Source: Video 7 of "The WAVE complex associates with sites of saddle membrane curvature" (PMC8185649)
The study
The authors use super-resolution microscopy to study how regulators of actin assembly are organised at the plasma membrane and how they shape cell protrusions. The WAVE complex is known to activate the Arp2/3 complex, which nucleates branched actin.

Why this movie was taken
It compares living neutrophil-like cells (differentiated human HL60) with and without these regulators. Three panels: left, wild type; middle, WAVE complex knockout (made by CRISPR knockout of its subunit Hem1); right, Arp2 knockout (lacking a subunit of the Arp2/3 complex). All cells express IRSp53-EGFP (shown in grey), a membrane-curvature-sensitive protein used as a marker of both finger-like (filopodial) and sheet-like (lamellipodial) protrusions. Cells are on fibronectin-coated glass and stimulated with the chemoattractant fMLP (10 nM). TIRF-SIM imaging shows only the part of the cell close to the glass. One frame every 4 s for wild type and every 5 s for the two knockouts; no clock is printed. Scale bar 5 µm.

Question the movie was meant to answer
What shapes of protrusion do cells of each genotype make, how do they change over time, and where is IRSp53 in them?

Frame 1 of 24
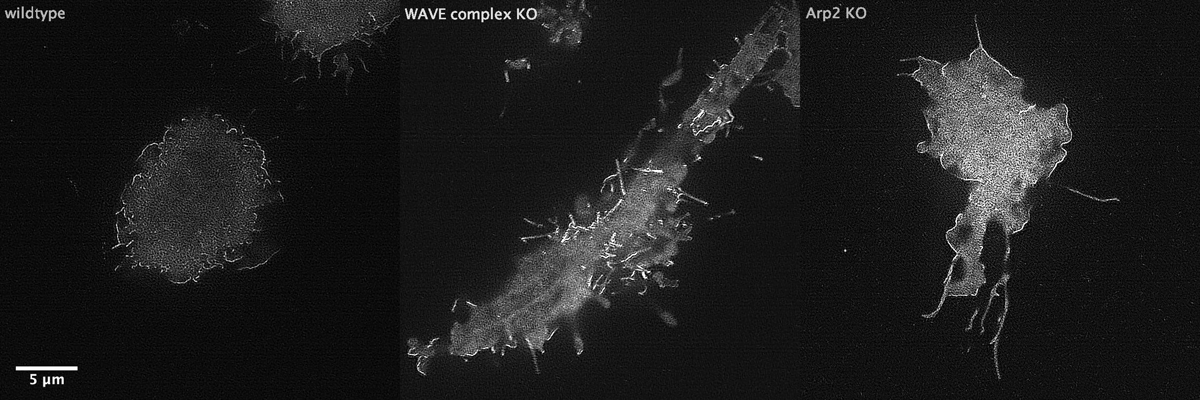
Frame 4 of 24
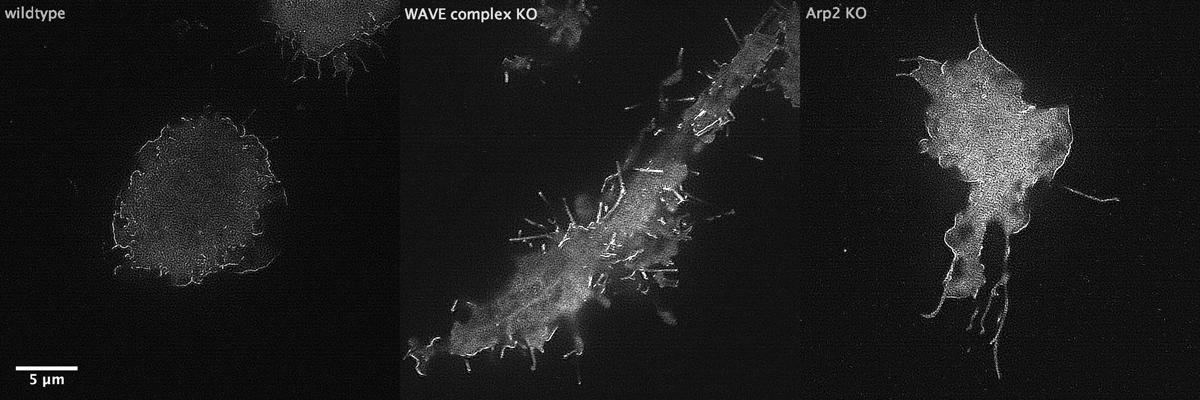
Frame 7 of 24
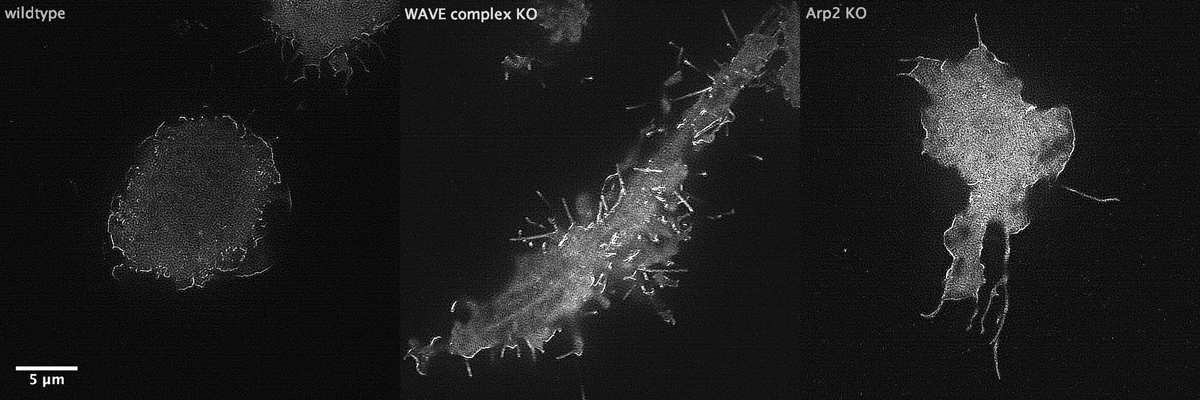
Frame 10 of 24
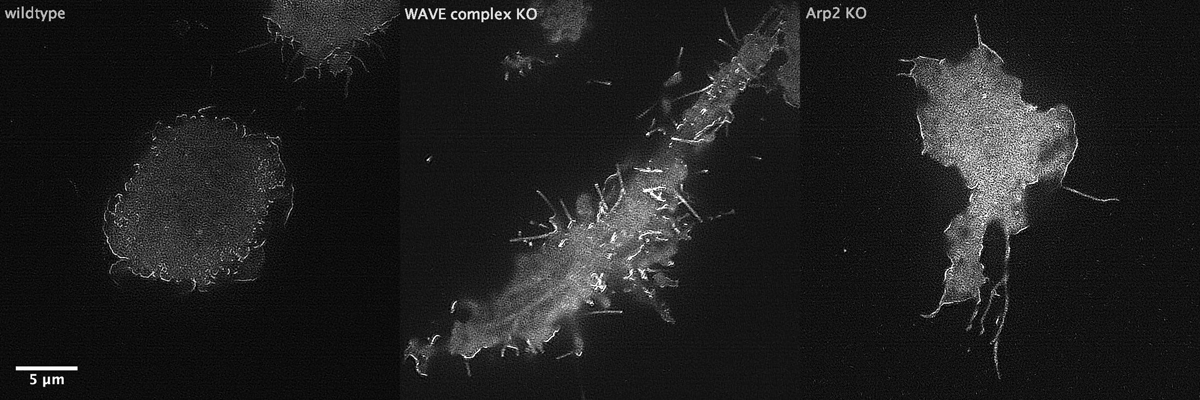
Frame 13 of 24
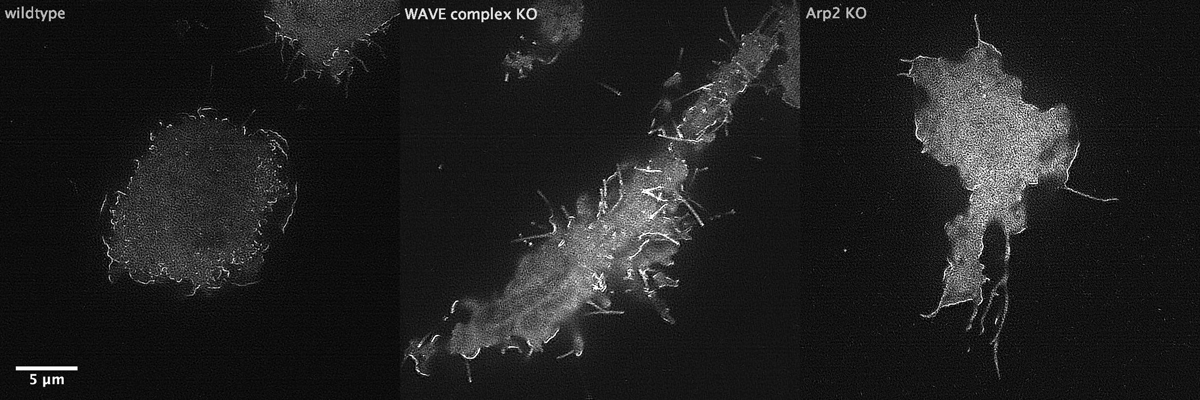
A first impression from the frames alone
Loss of the activator and loss of the nucleator give different behaviours. Seen: the WAVE-null cell continually makes and loses straight fingers while its body barely moves; the Arp2-null cell advances slow, shared edges, keeps its strands fixed and makes no new long fingers. Established: WAVE activates Arp2/3, so a simple linear pathway would predict similar shapes. Inference: Arp2/3 may seed the fingers of WAVE-null cells through another activator, or WAVE may organise edges without Arp2/3.

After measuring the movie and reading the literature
WAVE and Arp2 knockouts make different cell protrusions
In one movied cell of each kind, a neutrophil-like cell lacking WAVE kept sprouting and losing thin fingers while one lacking Arp2 only advanced slow sheet-like edges, a contrast that the same laboratory had already published together with the same suggested reason.

The deciding experiments (blocking Arp2/3 in WAVE-null cells, double knockouts, an Arp2/3 label in the fingers) are absent here, so what builds the fingers is untested. The movie holds one main cell per genotype.

What is seen is mostly as the first reader wrote. I checked every automatically flagged new thin object as a crop: 13 of 31 in the WAVE-null panel are clear new fingers and 6 more are possible; 0 of 4 in the Arp2-null panel are. Thin structures outside the body persist far less in the WAVE-null cell, with 47% left after 20 s against 92%. The size depends on the method: another setting gives 80% against 93%, and a low threshold reverses the order because dim strands flicker in and out of detection. The direction holds in three of four settings.

One clause fails. The WAVE-null footprint grew 28% and the Arp2-null one 19%; haze inflates the first, but nothing shows the WAVE-null body moving less, and the paper measures faster protrusion in WAVE-null cells.

The fixed Arp2-null strands look like retraction fibres. They exist in frame 1, the edge merely meets one, and a wild-type cell trails equally fixed branched strands. They say little about finger assembly.

Other movies partly agree. WAVE crescents line the edges of an ARP2-null cell and an Arpc2-null macrophage makes sheets, 2 of 2 testable cells. In that macrophage 0 of 5 flagged objects was a finger, yet by eye one pair of short fingers lengthened and vanished. No second WAVE-null movie exists.

The source paper makes this contrast the message of Fig. 7, with widths and speeds from 10-11 cells per genotype, and concludes that WAVE shapes edges beyond activating Arp2/3. That is one of the reader's inferences. The other was printed in 2019 by the same laboratory: ARP2-null cells, unlike WAVE-null ones, did not make elongated fingers, 'suggesting that such protrusions in WAVE-null cells may depend on Arp2/3 activity'. N-WASP can drive Arp2/3 sheets in WAVE-deficient melanoma cells, but filopodia increase through formins after Arp2/3 loss in fibroblasts and after SCAR/WASP loss in Dictyostelium.

So the contrast is real in these two cells and supported by the paper's sample for shape and speed. That WAVE works partly without Arp2/3 is likely; that Arp2/3 makes the fingers is about even odds and untested. Both ideas are already in print. Only finger counts from single cells would be added.

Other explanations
1. Formins or Ena/VASP build the WAVE-null fingers without Arp2/3. For: Arp3-depleted fibroblasts make more filopodia with raised FMNL2/3; Dictyostelium lacking SCAR and WASP make dDia2 filopods essentially without Arp2/3; one pair of transient fingers in the Arpc2-null macrophage. Against: 0 new fingers in this Arp2-null cell and ARP2-null HL60 reported without elongated fingers. About 45%; other cell types, untested here.
2. The fixed Arp2-null strands are retraction fibres, not protrusions that failed to turn over. For: present in frame 1 and 99% fixed; the edge merely meets one; equally fixed branched strands behind a wild-type cell in V5, and I-BAR-rich branched trailing strands in wild type in Fig. 6C. Their formation was not filmed. About 85%. So strand stability is not evidence about finger assembly.
3. Cell-to-cell variation or reporter level. Against: Fig. 7B, width P=0.014 and speed P=0.003 between knockouts; IRSp53-EGFP level similar in wild type and WAVE-null lines (Fig. S4C). Left open: Fig. S4C shows no ARP2-null line, and finger birth was never counted in a sample. About 10% as sole cause.
4. Artefact. Drift and repeated frames excluded. Threshold choice changes the lifetimes and in one setting reverses the order, but the hand-checked crops still give 13 against 0.

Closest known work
Nearest: PMC6805013 (Graziano et al. 2019, same lab, opened). WAVE-null dHL60 make 'dynamic finger-like protrusions'; 'unlike WAVE-null cells, ARP2-null cells ... did not produce elongated finger-like protrusions (S4 Video), suggesting that such protrusions in WAVE-null cells may depend on Arp2/3 activity'. Same genotypes, cell type, substrate and chemoattractant, same observation and same inference. Differs in marker (Rac sensor), confocal, 10 s interval, 100 nM fMLP in S4 Video. What is left: finger counts and lifetimes from one cell.
PMC8185649 (source, opened): the other half, edges organised by WAVE without Arp2/3.
PMC9511706 (opened): WAVE-deficient melanoma cells make Arp2/3-dependent lamellipodia-like structures through Cdc42 and N-WASP; another activator, but sheets.
PMC5800805 (opened): SCAR/WASP double loss gives formin filopods.
PMC7882613 (opened): Arp3 loss in fibroblasts increases filopodia; opposite sign.
PMC8719638 (opened by keyword): WASP in neutrophils; passages returned show no WAVE-null finger test.
PMC1474932 (Steffen 2006): not in the open collection; known only from a reference list.

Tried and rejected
First ridge threshold missed the dim wild-type cell. Noise-based threshold failed on V5 (zero background noise) and gave 64 and 16 raw objects in WAVE-null and Arp2-null. Low normalised threshold reversed the persistence order because Arp2-null strands flicker at threshold. Raw event counts rejected as finger counts after viewing every crop: 12 of 31 WAVE-null, 4 of 4 Arp2-null and 5 of 5 V8 events are not new fingers. Wild type and V5 event counts not used, as the detector also picks lamellipodium edges and folds; wild-type persistence in a check includes the scale bar. Crops were scored by one unblinded reader.

